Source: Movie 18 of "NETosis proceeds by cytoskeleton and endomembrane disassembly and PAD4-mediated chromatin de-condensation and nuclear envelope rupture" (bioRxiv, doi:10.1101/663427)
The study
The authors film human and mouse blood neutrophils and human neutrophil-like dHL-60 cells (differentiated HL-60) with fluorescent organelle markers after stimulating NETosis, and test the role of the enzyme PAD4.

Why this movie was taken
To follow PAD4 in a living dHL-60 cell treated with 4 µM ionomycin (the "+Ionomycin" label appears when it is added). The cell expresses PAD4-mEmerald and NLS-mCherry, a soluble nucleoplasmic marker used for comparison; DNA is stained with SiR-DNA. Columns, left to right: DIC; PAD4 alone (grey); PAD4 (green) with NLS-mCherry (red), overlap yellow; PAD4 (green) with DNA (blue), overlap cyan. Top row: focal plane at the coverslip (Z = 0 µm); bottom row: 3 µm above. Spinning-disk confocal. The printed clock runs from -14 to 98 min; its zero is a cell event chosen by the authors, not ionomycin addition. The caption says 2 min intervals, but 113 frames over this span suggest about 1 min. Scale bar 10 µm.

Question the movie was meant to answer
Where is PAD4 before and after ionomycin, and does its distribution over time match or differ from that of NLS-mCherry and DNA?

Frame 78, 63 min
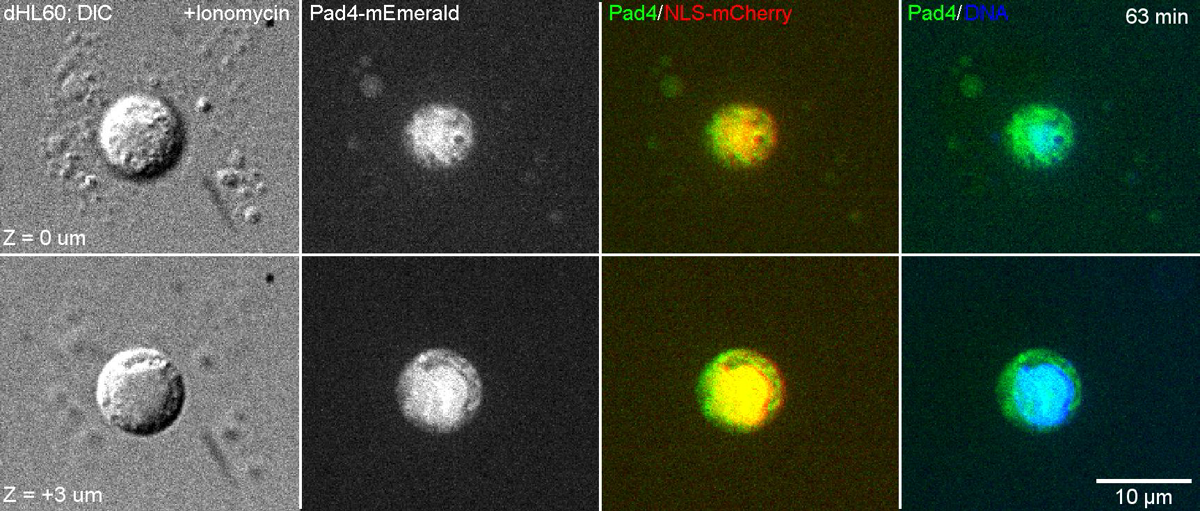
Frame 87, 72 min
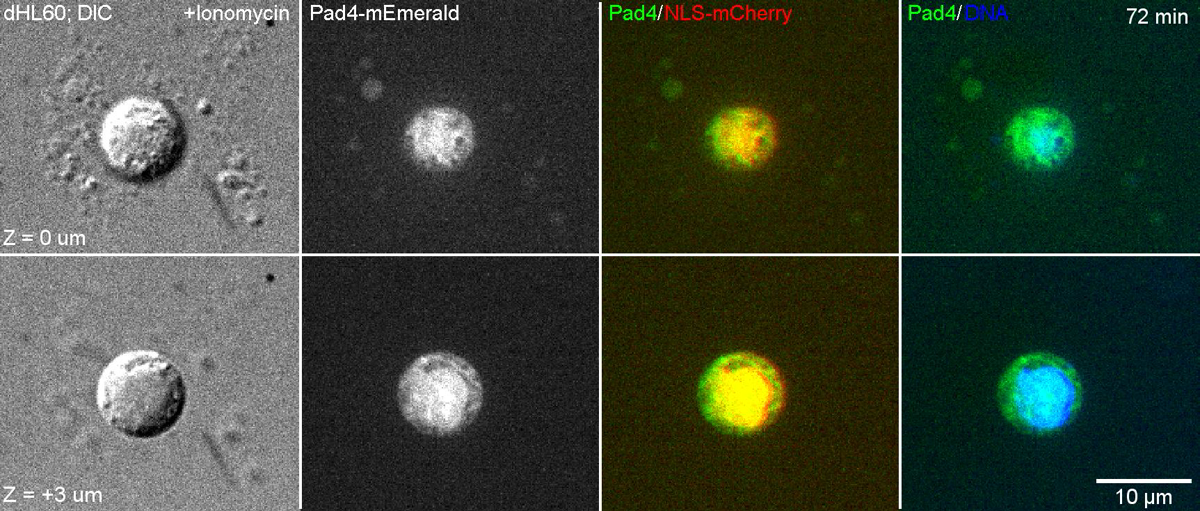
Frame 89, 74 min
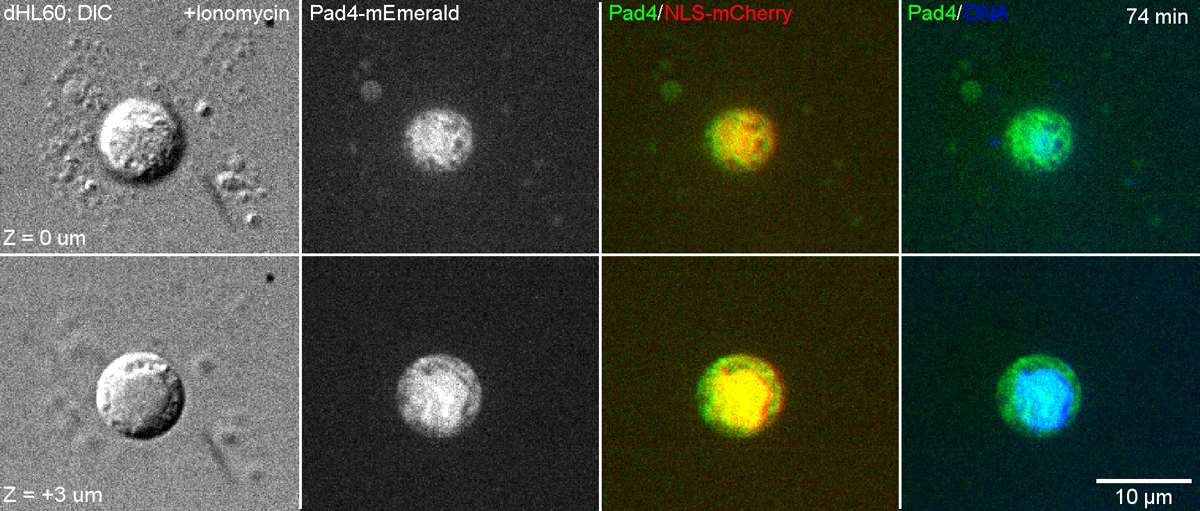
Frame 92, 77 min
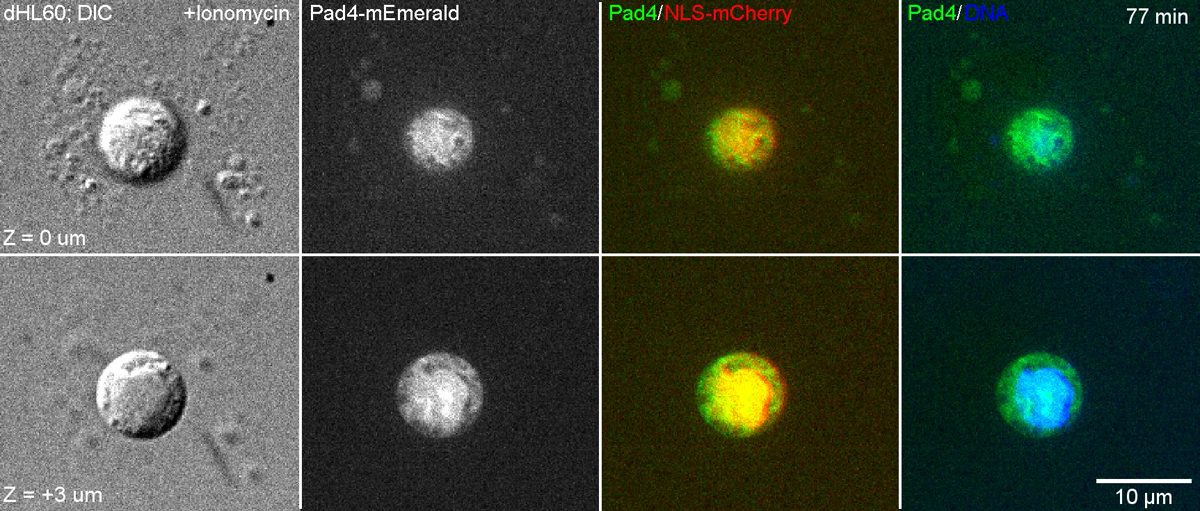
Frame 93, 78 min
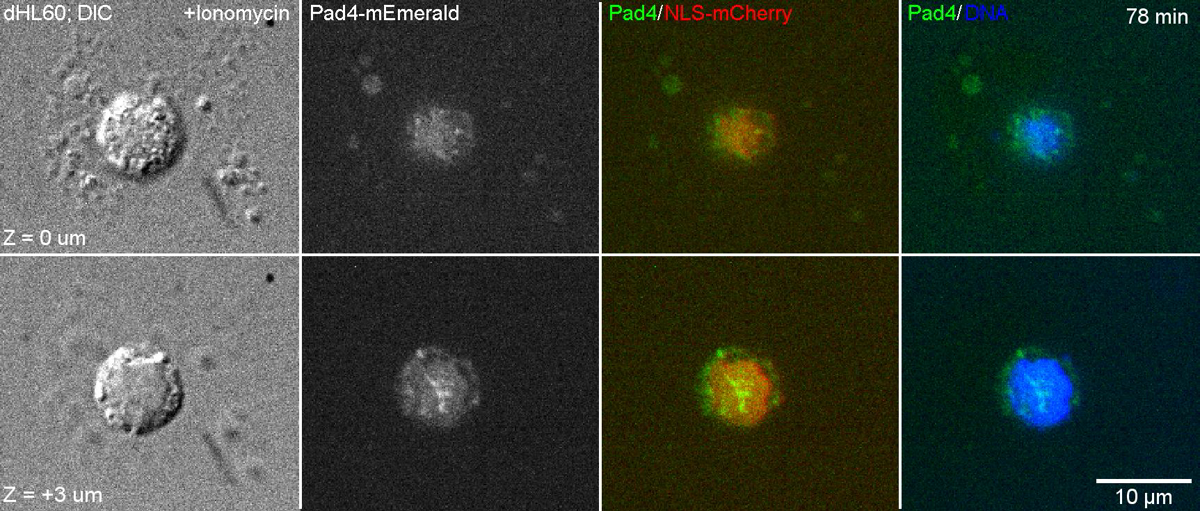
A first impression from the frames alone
A minority of PAD4 is held on branching intranuclear streaks that outlast the soluble pool. Frames: faint branching PAD4 streaks emerge by about 63 min, before lysis, and stand out from 78 min. They run along slightly DNA-poor tracks, lack NLS-mCherry, hold a branched form to about 88 min and later look like short rods and spots. Inference: PAD4 could be bound to infolded envelope, a nucleolar or interchromatin remnant, cytoskeletal material that entered the nucleus, or aggregates. Gradual appearance before lysis suggests slow build-up or unmasking rather than an effect of lysis alone. The rods may be another optical section through the same structure.

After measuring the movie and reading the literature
Some PAD4 stays on branched streaks after lysis
In one filmed neutrophil-like cell, most of the enzyme PAD4 left when the cell lost its soluble proteins, but a small part stayed inside the DNA mass on branched, slightly DNA-poor streaks whose identity is untested; a second cell kept PAD4 patches, not branches.

The tests that would identify the streaks (membrane, lamin or nucleolar marker with PAD4, endogenous PAD4, DNase, full z-stack) cannot be run on these movies. What follows is one cell closely measured and one looser comparison.

PAD4 is usually treated as a soluble nuclear enzyme acting on histones, and in this dHL-60 cell most of it behaves so. When contents are lost between 77 and 78 min, PAD4 over the DNA falls from 155 to 36 grey levels by frame 100, while NLS-mCherry falls from 199 to 6. The remainder is not uniform. In frames 93-104 PAD4 draws a branched figure near the nuclear centre, 1.8-2.3 times its flanks. All bright spots together hold about a tenth of residual PAD4, the branches less. NLS-mCherry is flat there, neither enriched nor excluded, and DNA is 3-9% lower. The streaks after lysis are real and not bleed-through.

Two parts of the first account are softened. Before lysis, texture is present from at least frame 65, but the branched template matches only at r 0.37-0.45 in most late frames. The PAD4 display is clipped, and a simulated constant pattern reproduces part of the rise, so build-up is possible, not shown. The late rods and spots accompany a shrinking DNA section at +3 µm but not at the coverslip, which favours a changed section; PAD4 also keeps declining, so loss or bleaching may contribute.

Branches appear in 1 of 2 wild-type PAD4 cells. The other, in Movie 20, keeps three or four blob-like patches long after soluble PAD4 has gone. The single mEmerald-alone cell shows none inside the DNA, on a black-clipped display; the K59A mutant shows four objects.

Movie 6 offers a candidate: Lap2beta leaves a Y-shaped membrane inside the DNA and ER leaves rods and spots, with DNA dips of similar depth. I favour trapped envelope/ER membrane at about 0.35. Against it, PAD4 shows no rim at the DNA edge and the second cell has blobs. A nuclear-body remnant and aggregates of overexpressed PAD4 are each nearly as likely.

The preprint plots the retained PAD4 (Fig. 6E), pictures the streaks (Fig. 6D) and says the remaining PAD4 leaves with the NET, without describing the structure in the passages read. Among papers opened, the nearest reports ER-associated PAD4 in monocytes. The journal version was unavailable. What is new is therefore the description, not an established mechanism.

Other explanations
1. Nucleolar or interchromatin remnant. For: DNA-poor, central, no rim. Against: thin branching tracks are unusual for a nucleolus (general knowledge); no marker. About 0.25.
2. Aggregates of overexpressed PAD4 at high calcium, filling gaps in chromatin. For: transfected cells, ionomycin, blob-like patches in Movie 20, 4 objects with the K59A mutant. Against: a stable branched shape in Movie 18. About 0.25.
3. Cytoskeletal (vimentin) remnant. For: filament-like. Against: vimentin became spots in the one Movie 8 cell. About 0.08.
4. Autofluorescence, bleed-through or display artefact. Against: no objects inside DNA with mEmerald alone (black-clipped), NLS flat at streaks, same figure in 11 frames. About 0.07.
Separate question, timing: unmasking or slow build-up is unresolved.

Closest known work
Nearest: the source preprint itself (opened), which plots residual nuclear PAD4 and pictures the streaks. What is left as new is only the description: that part of the retained PAD4 sits on branched DNA-poor streaks. Next: PMC10542449 (passages opened): PAD4 in the organelle fraction and co-localised with ER in monocytes; no NETosis or intranuclear streaks in the passages read. PMC5622307 (passages opened): granular, partly perinuclear PAD4 in fixed resting neutrophils, called not freely soluble. PMC11384698 (passages opened): nesprin-1 and LBR remnants in ionophore NETosis; PAD4 not localised to them in passages read. PMC3463874 (passages opened): PAD4 overexpression decondenses U2OS chromatin. PMC7132277: journal version, not available. Eight searches (titles and openings only) showed no branched intranuclear PAD4.

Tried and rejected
Rejected: mCherry bleed-through (NLS flat at streaks); noise (11 frames agree); stage drift (fixed speck within 1 px in frames 60-113, though the cell moves several pixels). Came out against the favoured reading: no PAD4 rim at the DNA edge; blobs instead of branches in the second cell; objects also with the K59A mutant; branched template only 0.37-0.45 before lysis. Not established: gradual build-up (partly clipping); fragmentation into rods (section change likelier, but PAD4 also declines). Could not be run: marker co-localisation, endogenous PAD4, FRAP, DNase, full z-stack. Frames 49-50, 74 and 88-89 contain passing cells or debris; the frame 88 DNA mask fell on one.

